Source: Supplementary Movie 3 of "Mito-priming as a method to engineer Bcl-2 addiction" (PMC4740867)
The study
The authors make cell lines that express a pro-apoptotic BH3-only protein and an anti-apoptotic Bcl-2 family protein together from one construct (2A peptide), then add BH3 mimetics, drugs that bind anti-apoptotic Bcl-2 proteins, to study how this family controls the permeability of the mitochondrial outer membrane.

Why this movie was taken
To follow a mitochondrial protein in single living cells after the drug. SVEC cells (mouse endothelial line) stably express eGFP-tBID with BCL-xL and were transfected with SMAC-mCherry. All are treated with 10 µM ABT-737, which targets BCL-2 and BCL-xL. Green is taken to be eGFP-tBID and red SMAC-mCherry, a protein of the mitochondrial intermembrane space; only some cells show red. Blue is not explained in the caption; it looks like a DNA stain. Single panel, Nikon A1R confocal, one frame every 5 min; the printed clock runs from 0 to 65 min (the caption says 1 hour). No scale bar seen in the frames supplied.

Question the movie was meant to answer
Does the distribution of SMAC-mCherry within cells change after ABT-737, and if so when, and in which cells?

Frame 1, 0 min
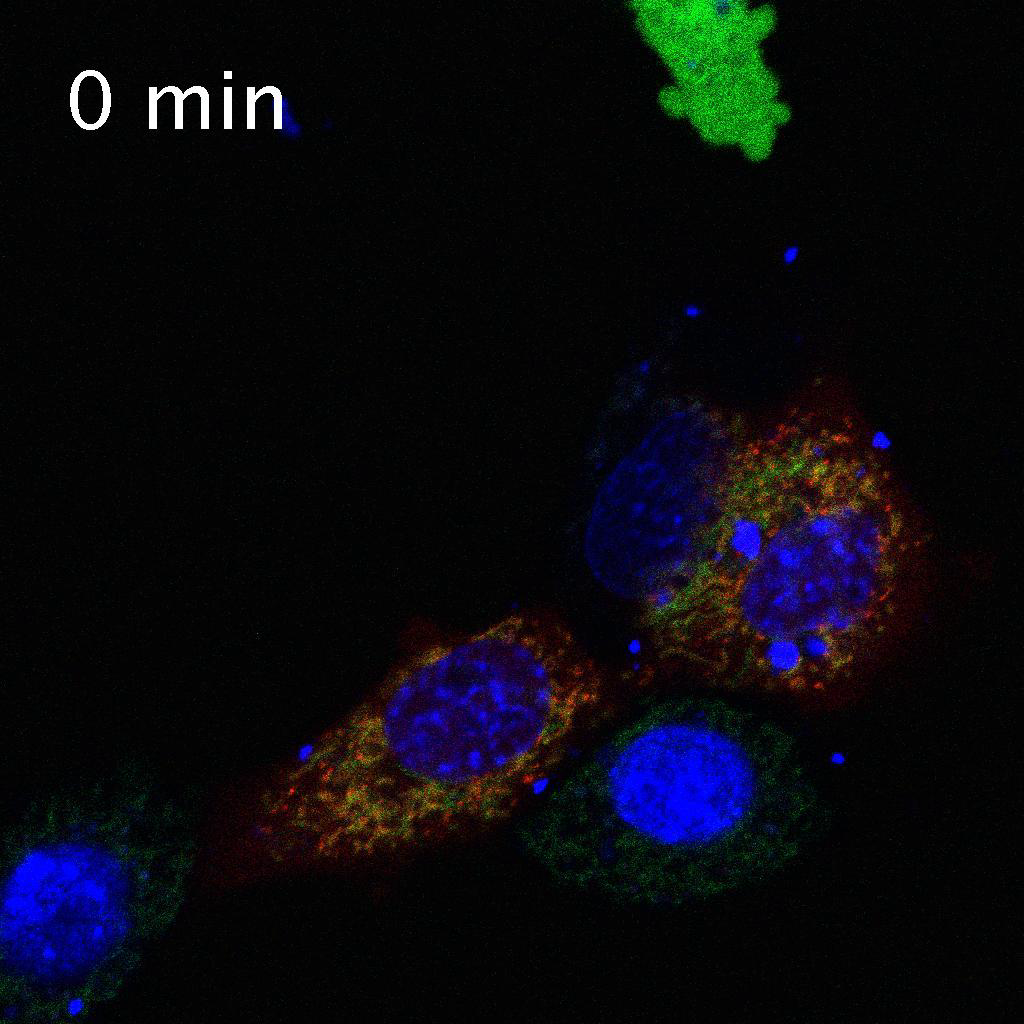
These endothelial cells carry a death signal held in check. tBID can activate BAX and BAK, which form pores in the mitochondrial outer membrane, but co-expressed BCL-xL binds tBID and restrains these effectors. While that membrane is intact, SMAC stays in the intermembrane space; once released, it blocks the caspase inhibitor XIAP. ABT-737 occupies BCL-xL's BH3-binding groove, so the test is whether it unleashes enough tBID, BAX or BAK to let SMAC out.

At clock zero, most SMAC-mCherry is still inside mitochondria in the two clearly transfected cells, where it marks threads and grains around the nucleus and overlaps much of the eGFP-tBID, as expected for tBID on the outer membrane. A faint SMAC haze also fills their cytoplasm and overlies their nuclei, probably overexpressed protein not yet imported, though slight early leakage cannot be excluded. One of them carries a small SMAC-filled bulge on its flank, so its surface is perhaps not fully quiet. Two neighbours have dim, reticular tBID and no evident SMAC, so they cannot report release; a third, with a pale nucleus, has only a trace of tBID. These cells' nuclei are large and uncondensed. The compact DNA-stained bodies beside one transfected cell's nucleus could be micronuclei or engulfed fragments. One separate cell is already contracted and blebbed, with intense, diffuse eGFP; it is probably under stress or dying, so its state cannot be credited to the response filmed from here.

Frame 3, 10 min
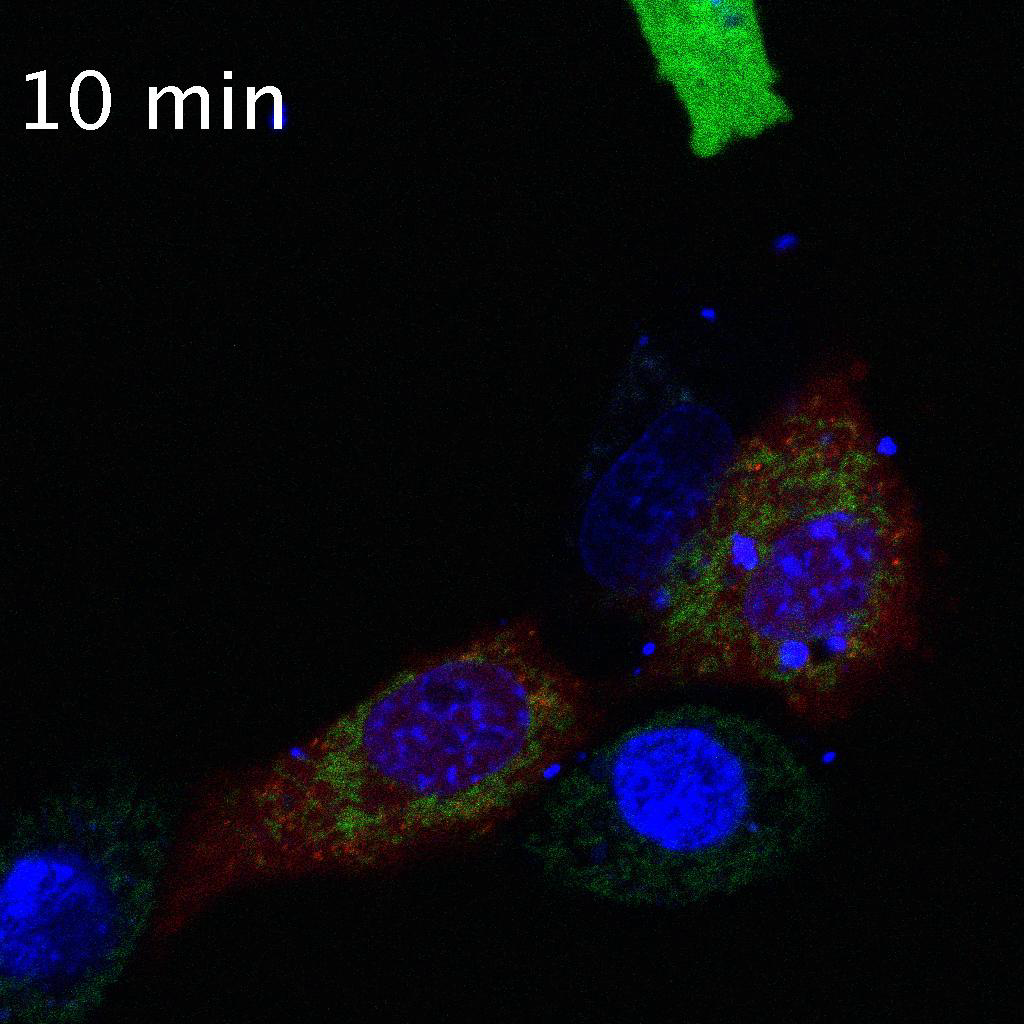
Mitochondria in both transfected cells are now releasing SMAC, so their outer membranes have probably become permeable. At 5 min SMAC-mCherry still marked mostly grains, already a little fainter and less matched to tBID than at the start; by 10 min most grains have faded and SMAC fills the cytoplasm more evenly, with a few bright mitochondria remaining, so release is well advanced but incomplete. The two cells make their main switch within the same 5 min sampling step. SMAC over both nuclei also rises by about a third in that step, so some released protein has probably entered the nucleoplasm. The total SMAC in each cell section barely changes, so the protein is redistributed rather than bleached, and eGFP-tBID stays on a perinuclear network, so the mitochondria have not simply left focus.

This fits ABT-737 displacing BCL-xL's partners and letting BAX or BAK open pores, though neither is labelled here. tBID remains membrane-bound while SMAC, which is soluble, escapes. One transfected cell already pushes out a cluster of SMAC-filled blebs at 5 min, while most of its SMAC is still granular, and these have largely retracted by 10 min. Its surface therefore becomes active around the onset of release, before any strong contraction. Nuclei remain uncondensed. The SMAC-negative neighbours keep reticular tBID, but their membrane permeability is unreported. The separate bright eGFP cell's blebs retract and its edge smooths, so it is mechanically active, not dead.

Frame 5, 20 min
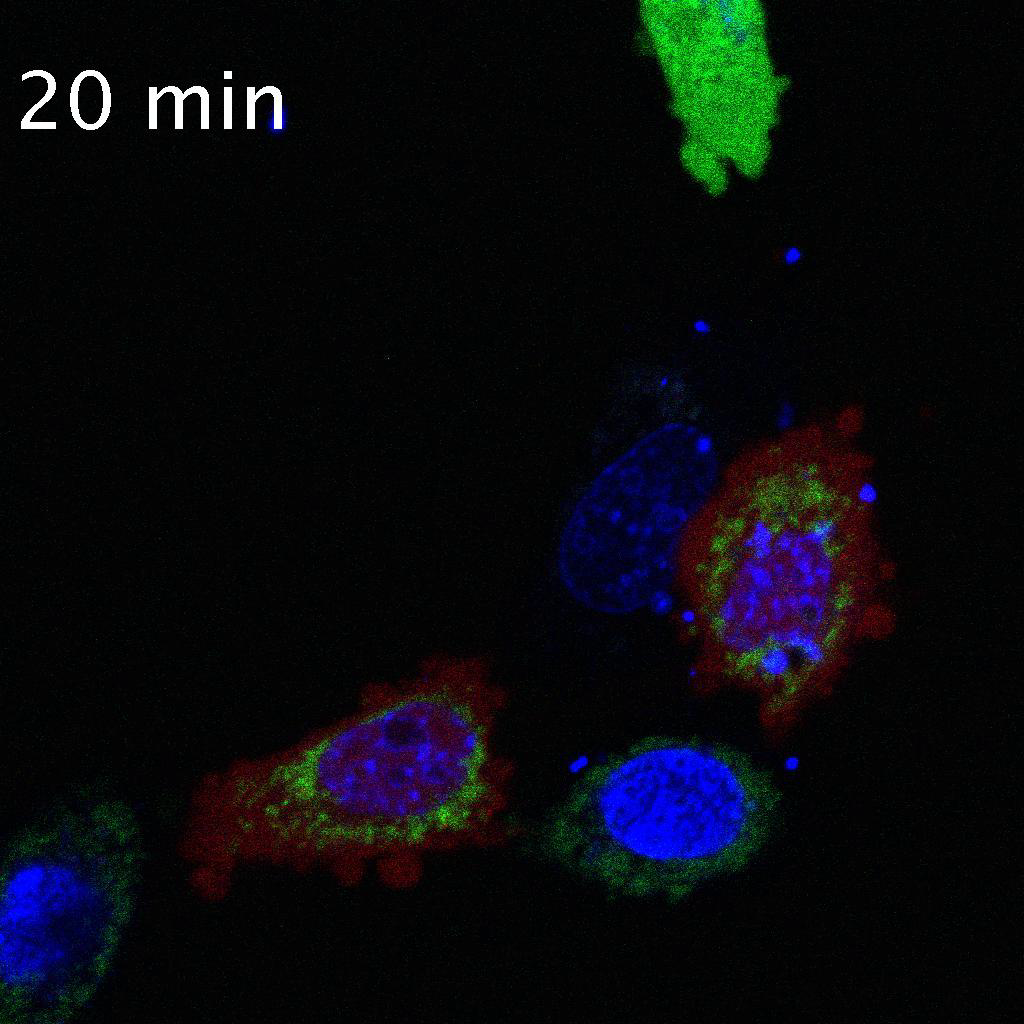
The two SMAC-releasing cells have now moved into sustained contraction and blebbing, the execution phase of apoptosis. By 15 min SMAC-mCherry has lost nearly all its grains while both cells still cover almost their full area, with blebs at the edge; by 20 min one has lost about a sixth and the other about a quarter of that area, pulling in their margins and growing rounded blebs. So release nears completion before strong contraction begins. SMAC fills the blebs whereas tBID stays in a tightening perinuclear network, so cytosol is being pushed outward while mitochondria largely stay behind. In other cells, caspase cleavage of ROCK1 drives actomyosin contraction and blebbing [PMC11139034]; that probably happens here, aided by SMAC relieving XIAP.

Both nuclei are smaller, one more irregular, but neither has fragmented. The SMAC-negative, tBID-positive neighbour between them also contracts: it loses more than a quarter of its area between 10 and 20 min, and its tBID mesh gathers into a denser ring around the nucleus. It may be responding to the drug or relaxing as its two neighbours pull away; its SMAC release remains unreported. The pale-nucleus cell, with very little tBID, shows no comparable collapse. The bright eGFP cell forms lobes again, so its earlier smoothing was not recovery.

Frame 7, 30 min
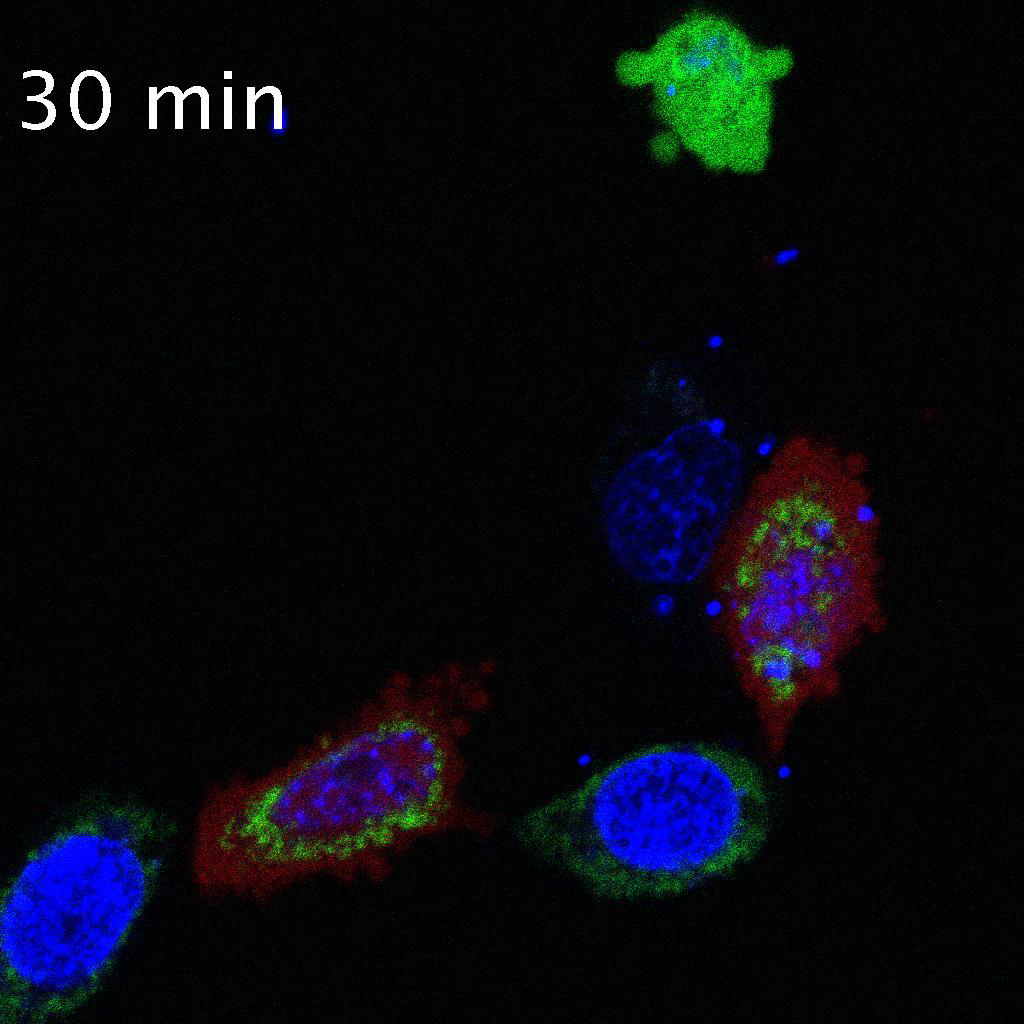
The two SMAC-releasing cells remain in execution, still contracting and remodelling their surface rather than breaking up. Between 20 and 30 min large blebs retract and others appear elsewhere, and by 30 min most are smaller. Such turnover suggests that cortical actomyosin is still active, which takes ATP, so these cells are probably not yet in terminal lysis. SMAC-mCherry stays diffuse with no return to grains, while tBID gathers into a tighter, coarser perinuclear band, probably clustered permeabilised mitochondria. SMAC over both nuclei keeps rising along with the cytoplasmic signal as the cells shrink, consistent with SMAC in the nucleoplasm. One nucleus narrows and the other loses a clear border, without definite fragmentation.

The SMAC-negative, tBID-positive neighbour between them holds its reduced area and its dense perinuclear tBID, without blebbing. Its contraction has therefore stalled rather than reversed, which suits either a limited response or a passive recoil. The pale nucleus becomes shorter and indented after 25 min, so its cell may be starting to retract, though a small focal change could contribute. The bright eGFP cell rounds up with large blebs, so it is still mechanically active.

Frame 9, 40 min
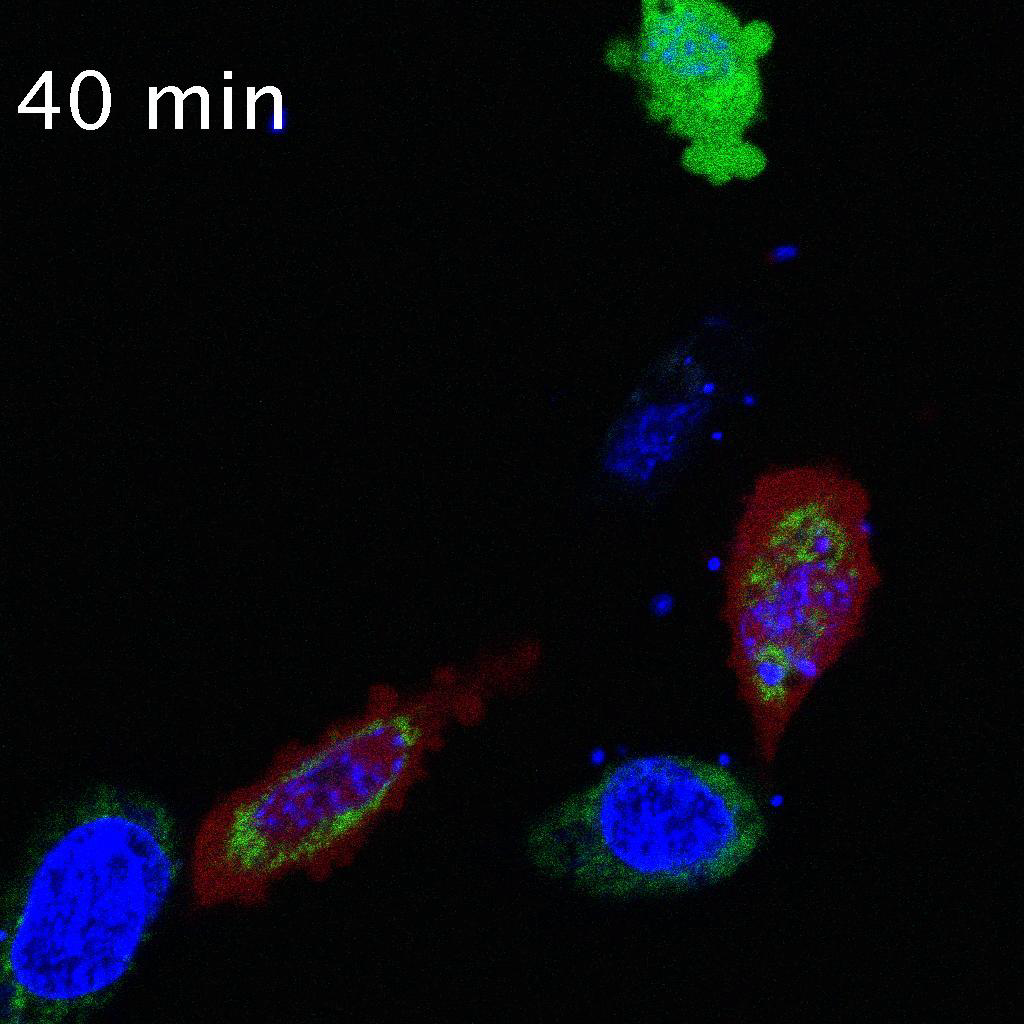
The two SMAC-releasing cells are still executing apoptosis, now with more shrinkage than vigorous blebbing. One narrows along with its nucleus and, between 35 and 40 min, withdraws the process that reached toward its tBID-positive neighbour, while a beaded extension persists and lengthens at the same end. Such beading probably reflects uneven cortical contraction and weakening adhesion. The other cell's margin draws in and its blebs become smaller. SMAC stays diffuse around a compact tBID network, so there is no sign of mitochondrial recapture, and the plasma membranes still retain SMAC. Neither nucleus has clearly fragmented.

The pale-nucleus cell now recoils. By 35 min its nucleus has moved away from the SMAC-releasing cell toward its own small patch of tBID, its outline has shrunk by about a third or more, and its smooth rim has crumpled into folds. Its DNA stain brightens modestly, so this is not only a loss of focus: the nucleus has probably lost the tension of a flat, spread cell. The cell may be contracting in response to the drug despite its low tBID, or springing back after losing its grip; without SMAC it cannot say which. By 40 min the nucleus is smaller again and blurred. The SMAC-negative, tBID-positive cells keep large nuclei without blebbing, so responses differ between cells. The bright eGFP cell keeps turning over blebs.

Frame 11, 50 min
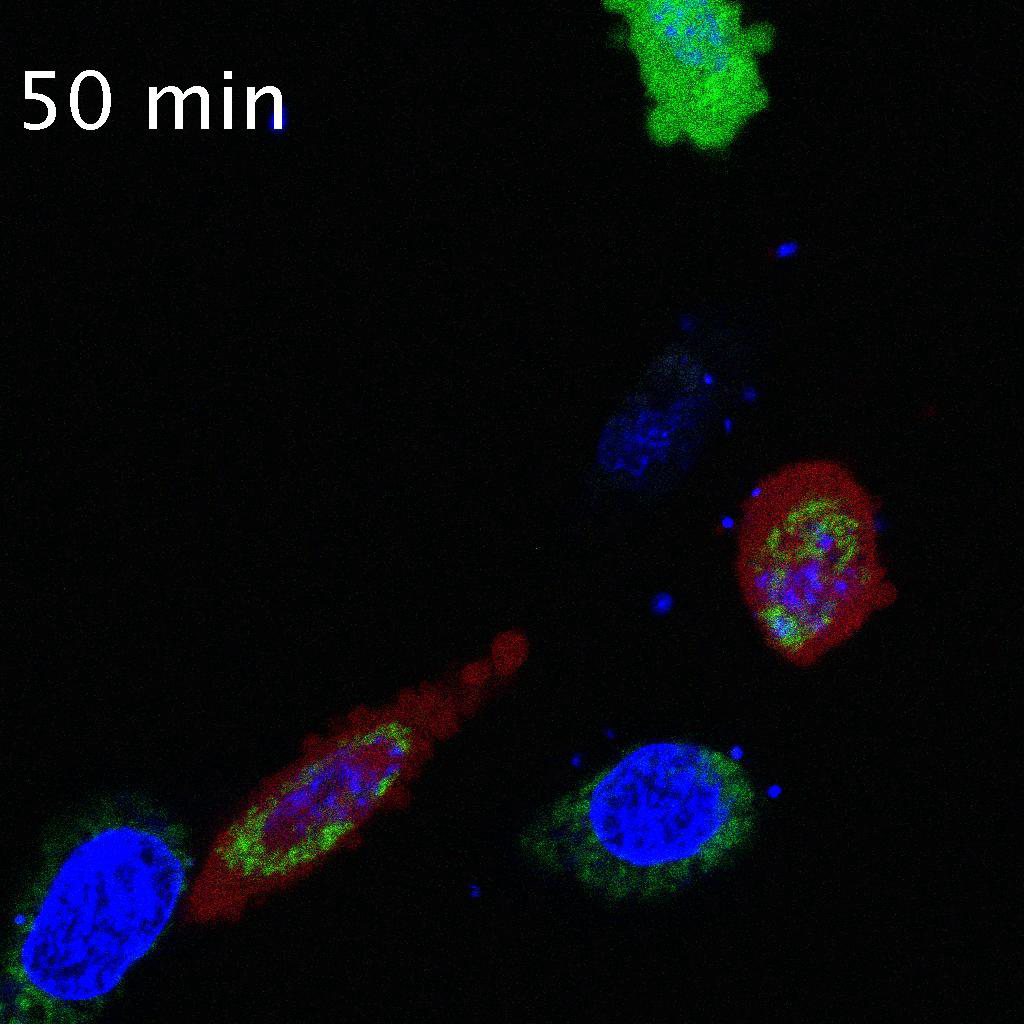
One SMAC-releasing cell has now lost its last long attachment and rounded up, so its contraction has apparently overcome adhesion. At 45 min it is still stretched into a thin tail beside its tBID-positive neighbour; by 50 min the tail is gone, the cell covers about a fifth less area, and the nucleus and lower compact DNA body have been carried along with the recoiling cell body. This fast recoil suggests tension built up until the anchor gave way. In other cells, caspases cleave adhesion proteins such as FAK, which may contribute here. The other SMAC-releasing cell remains elongated, its beaded extension now ending in a round bleb, so it is probably still anchored at its ends.

SMAC remains diffuse and retained in both cells, arguing against gross plasma membrane rupture. Their DNA is patchy and dim, without clear fragmentation. The SMAC-negative, tBID-positive cells still do not bleb. The pale nucleus stays small, folded and partly blurred, with no re-expansion, so its cell has not spread again; it may also have lifted partly out of the focal plane.

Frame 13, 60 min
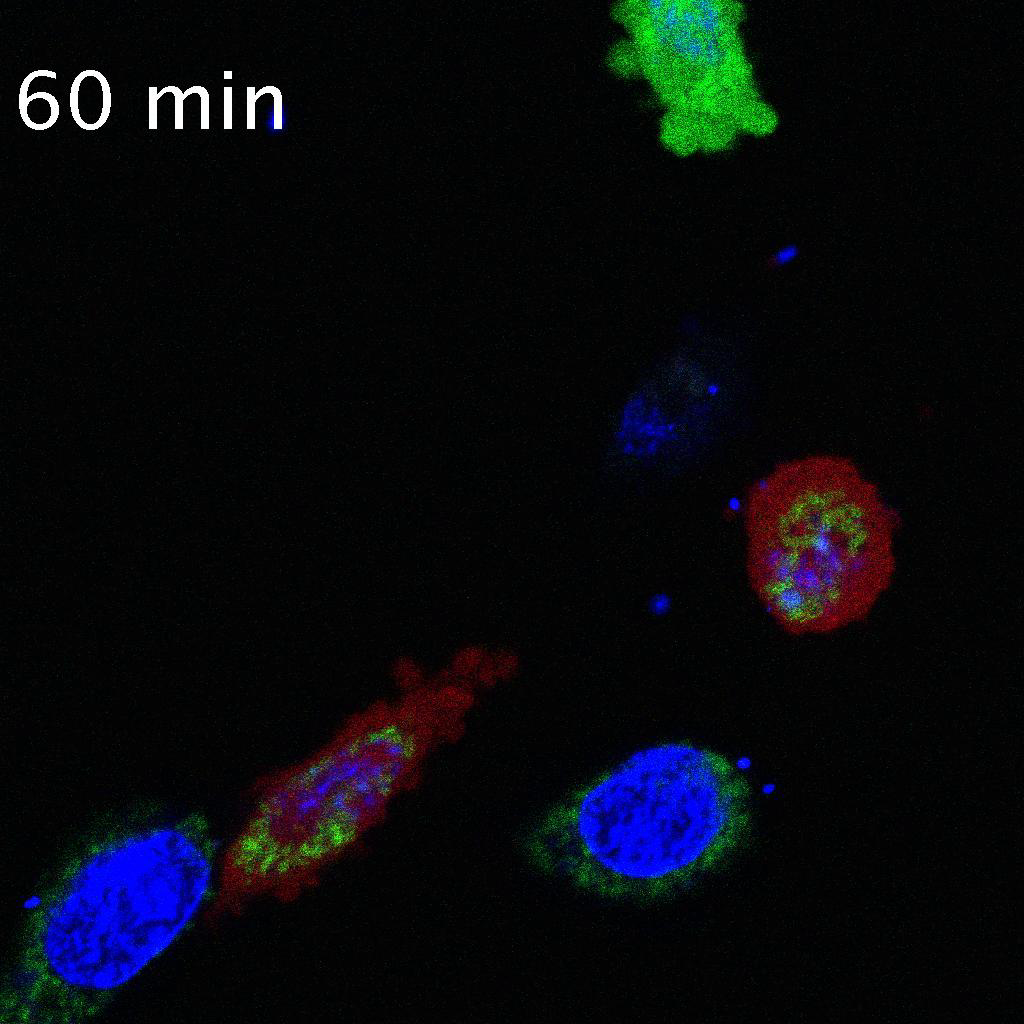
The two SMAC-releasing cells are still in a slow execution phase, remodelling their surfaces without breaking apart. The detached cell becomes rounder and loses its side bleb by 60 min, as expected when cortical tension is no longer opposed by adhesion. The elongated cell shortens its beaded extension by 55 min, then buds a cluster of new blebs along it, so its cortex is probably still contractile and supplied with ATP. Its opposite end tapers and draws inward. The tBID-positive neighbour at that end shifts its nucleus the same way, continuing a slow drift under way since about 30 min, so it is perhaps moving into freed space or being pulled through a remaining contact.

SMAC remains diffuse some 50 min after release began, with no return to mitochondria and no abrupt loss from either cell; its concentration in each holds steady. tBID stays on coarse perinuclear clusters. In the rounded cell the DNA profile keeps shrinking without brightening, so the nucleus is probably turning or leaving the optical plane rather than condensing, and neither nucleus clearly fragments. The SMAC-negative, tBID-positive cells still have large nuclei and no blebs; without the reporter, they could have intact mitochondria or have released SMAC without entering execution.

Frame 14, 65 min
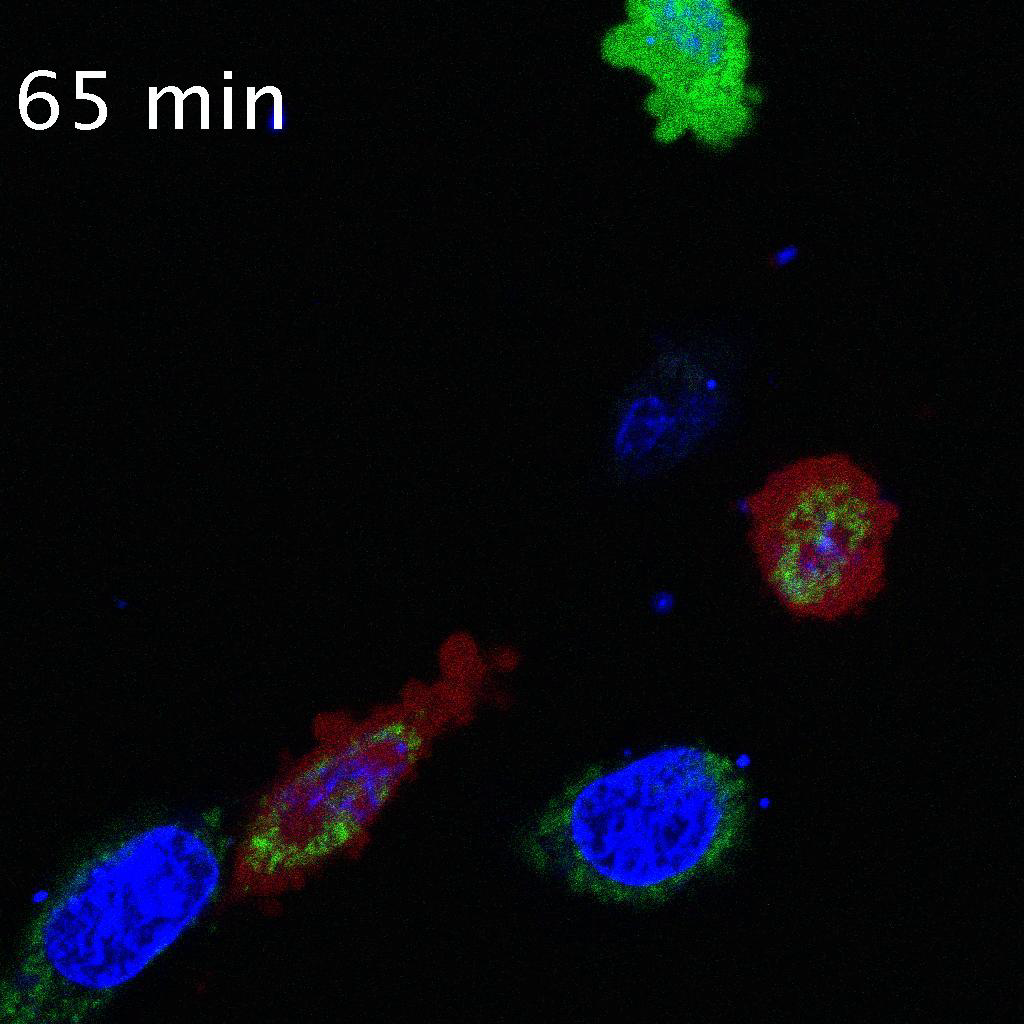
The two SMAC-releasing cells are still in execution at the end of the movie, with SMAC-mCherry diffuse and retained. In the elongated cell, the bleb cluster on the extension gives way to one large bleb with smaller ones beyond it, and another swells from its flank, so its cortex is probably still contracting. The outermost bleb looks nearly separate, but one optical plane cannot show whether it has pinched off. The detached cell, smooth at 60 min, becomes scalloped again, so rounding did not end its surface activity. Its lower DNA body fades beneath tBID, again probably through rotation or a focal shift.

The SMAC-negative, tBID-positive cells still have large nuclei and no blebs. The pale nucleus regains a clearer border but stays much smaller than while its cell was spread, so focus explains some of its blurring and not its lasting retraction.

Overall, SMAC left mitochondria in both reporter cells mainly between 5 and 10 min, around the time of the first blebs and before strong contraction, and did not return. Without an untreated control here, ABT-737 remains the likely trigger rather than a proven one.

